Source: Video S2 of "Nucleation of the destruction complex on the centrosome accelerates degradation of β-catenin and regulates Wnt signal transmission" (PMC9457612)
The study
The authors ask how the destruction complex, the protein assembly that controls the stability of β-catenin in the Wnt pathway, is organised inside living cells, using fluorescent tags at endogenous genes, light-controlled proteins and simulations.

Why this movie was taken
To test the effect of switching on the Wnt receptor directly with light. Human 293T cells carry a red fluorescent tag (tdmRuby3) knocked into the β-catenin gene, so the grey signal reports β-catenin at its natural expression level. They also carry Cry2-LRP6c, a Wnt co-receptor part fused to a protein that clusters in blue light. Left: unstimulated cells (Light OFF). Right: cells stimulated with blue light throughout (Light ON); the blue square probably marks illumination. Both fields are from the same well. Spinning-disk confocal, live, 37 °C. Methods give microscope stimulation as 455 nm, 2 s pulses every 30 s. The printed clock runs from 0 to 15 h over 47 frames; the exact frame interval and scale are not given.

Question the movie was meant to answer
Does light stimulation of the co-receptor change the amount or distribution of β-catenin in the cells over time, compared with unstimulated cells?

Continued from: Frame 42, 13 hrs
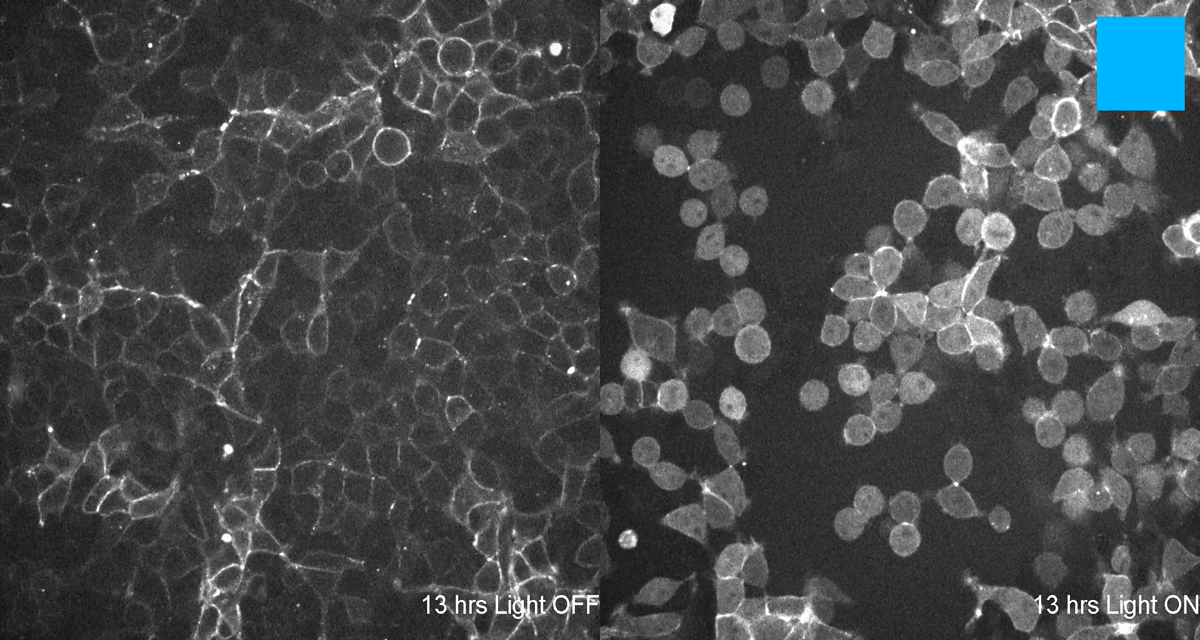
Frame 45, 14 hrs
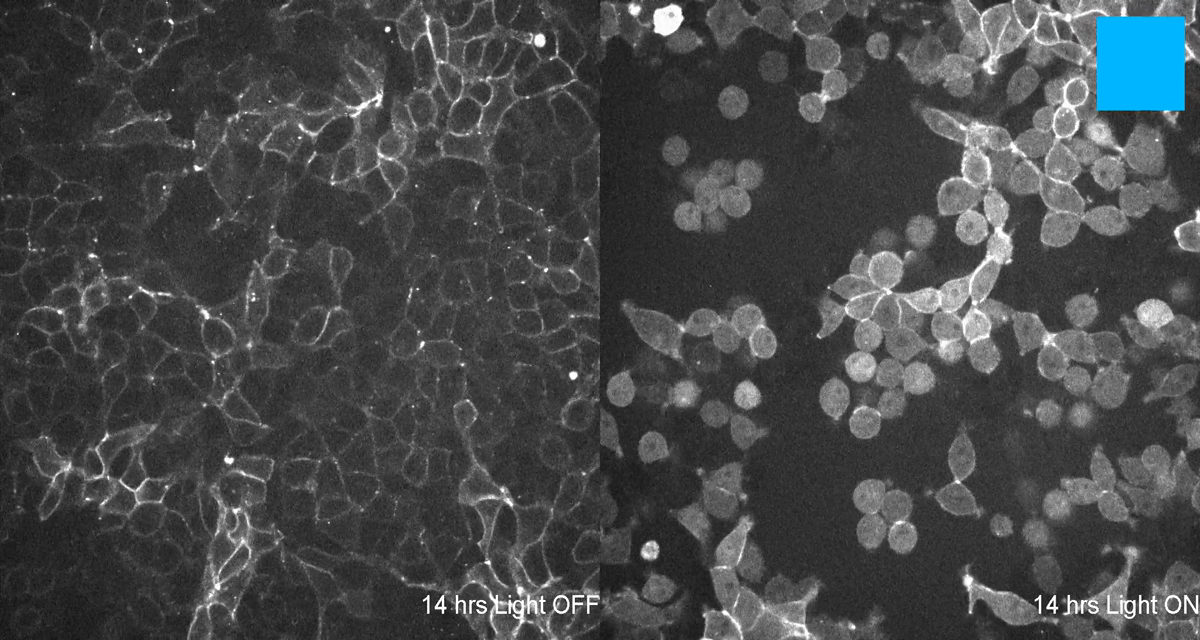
The free β-catenin pool in lit cells stays at its plateau, with cell bodies no clearly brighter than an hour ago, so synthesis and residual degradation still seem balanced. Loose lit cells draw together into a compact group, yet their diffuse label barely changes, again suggesting that this pool does not depend on particular contacts.

Lit cells complete division at this high β-catenin level. The cell that showed a metaphase-like bar gives way to two cells joined by a bright contact, and they bridge the two upper clusters in a chain. Nearby, a bright-bordered lit cell elongates and pinches into two, so sustained signalling does not visibly stop proliferation. The rounded cells of the unlit colony also divide, each replaced by two smaller adjoining cells with labelled borders and dim interiors. The contrast between conditions is thus kept through mitosis.

The lit pair with dark interiors is still clear for most of this hour, lying between filled neighbours, then blurs at the same place as it leaves the focal plane. Low Cry2-LRP6c remains only a guess for these cells, because the receptor is not labelled.

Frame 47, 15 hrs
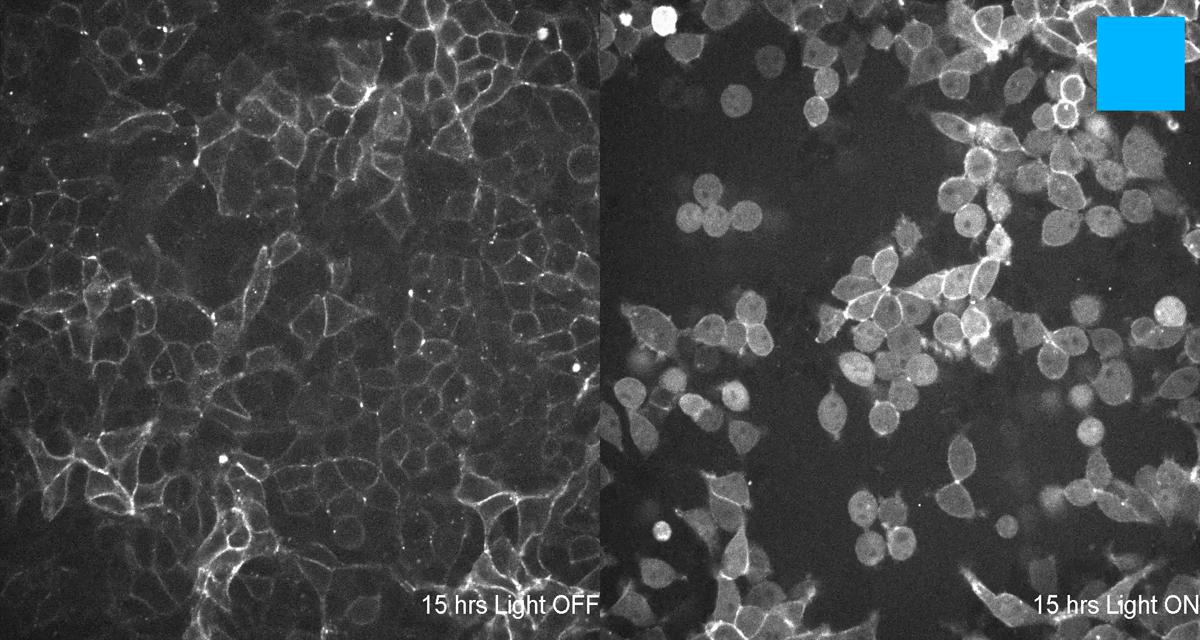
Β-catenin stays stabilised in the lit cells to the end of the movie, with bodies about as bright as an hour ago, so synthesis and residual degradation still appear balanced. Probably nucleolar dark spots remain, without general nuclear enrichment, and bright puncta are rare in lit cells while the unlit field keeps many. Unlit interiors stay dim while their bright junctions stretch and shorten. The movie therefore supports a light-dependent rise in free β-catenin over several hours, accompanied by loss of puncta, although only lit cells lacking Cry2-LRP6c could exclude a direct light effect.

Cadherin-bound β-catenin remains prominent. A rounded cell in the central rosette narrows into a wedge, bringing its labelled border to the bright point where neighbours meet. The compact foursome loosens instead, yet its members stay evenly filled, again separating the free pool from contact state.

At least one lit cell with a dark interior and a thin border returns to focus where the non-responding pair lay. It could be a low expresser, and its dark interior beside filled neighbours in the same plane shows that the response still varies from cell to cell.

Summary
293T cells keep β-catenin in a stable cadherin-bound pool at contacts and a free pool that, from other work, the destruction complex continuously marks for degradation. At 0 h both fields fit this Wnt-off state, with labelled junctions, dim interiors and small intracellular puncta, probably destruction-complex assemblies. Light should cluster Cry2-LRP6c, recruiting Axin and inhibiting GSK3, although neither step is visible here. Lit cells changed little by 2 h, became faintly filled at about 4 h, then brightened steadily until about 12 h and stayed level to 15 h, probably as residual degradation came to balance synthesis. From about 4 h, isolated puncta in the lit field fell from roughly 80 to about 20, while the unlit field kept most of its own (about 70–110 throughout). Dark, probably nucleolar, spots in filled centres suggest that β-catenin also entered nuclei. Unlit interiors stayed dim while those cells moved, divided and packed into a nearly continuous sheet. Lit cells divided too. Junctional β-catenin persisted in both fields, so the lit cells gained a diffuse pool without a general loss of adhesion.

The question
Yes: under light, β-catenin rises and its distribution changes from junctions plus puncta to junctions plus a diffuse pool through cytoplasm and probably nucleus. The 0 h frames show similar starting states, 4 h a weak difference, and 9, 12 and 15 h a clear one. Rounded unlit cells kept dim interiors, so shape alone does not explain it. The movie answers the descriptive question clearly but the mechanism only partly. In a companion movie, inhibiting GSK3 with CHIR fills cells with diffuse β-catenin in a similar way, so slowed degradation could suffice. This movie still shows one field per condition, without lit cells lacking Cry2-LRP6c. It cannot exclude a direct light effect, or show that slower degradation, rather than faster synthesis, causes the rise.

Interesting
1. Puncta become scarce as the diffuse pool grows (4–12 h). Signalling may dissolve destruction-complex assemblies, or β-catenin may leave intact ones, or brighter cytoplasm may hide the dimmest. I am confident that bright puncta decline, less of why. Tagged Axin or GSK3 with β-catenin in single cells would separate these.

2. Lit nuclei are about as bright as cytoplasm, without general enrichment, whereas HAP1 cells given WNT3A or CHIR accumulate β-catenin in nuclei above cytoplasmic levels (PMC8341982). Nuclear retention sites may be limiting, or the tag or cell type may matter. I am moderately sure of the distribution, less of its meaning. A nuclear marker, photobleaching recovery and a TCF reporter would test it.

3. Lit cells differ in diffuse β-catenin, and a pair kept dark interiors beside filled neighbours from about 10 h. Cry2-LRP6c or destruction-complex levels may set each cell's response, but starting expression also matters, so I am unsure. Lit cells also become rounder with wide gaps, which signalling, light toxicity or density could cause. Tracking single cells with labelled Cry2-LRP6c, beside lit cells lacking it, would show whether receptor dose predicts the plateau.

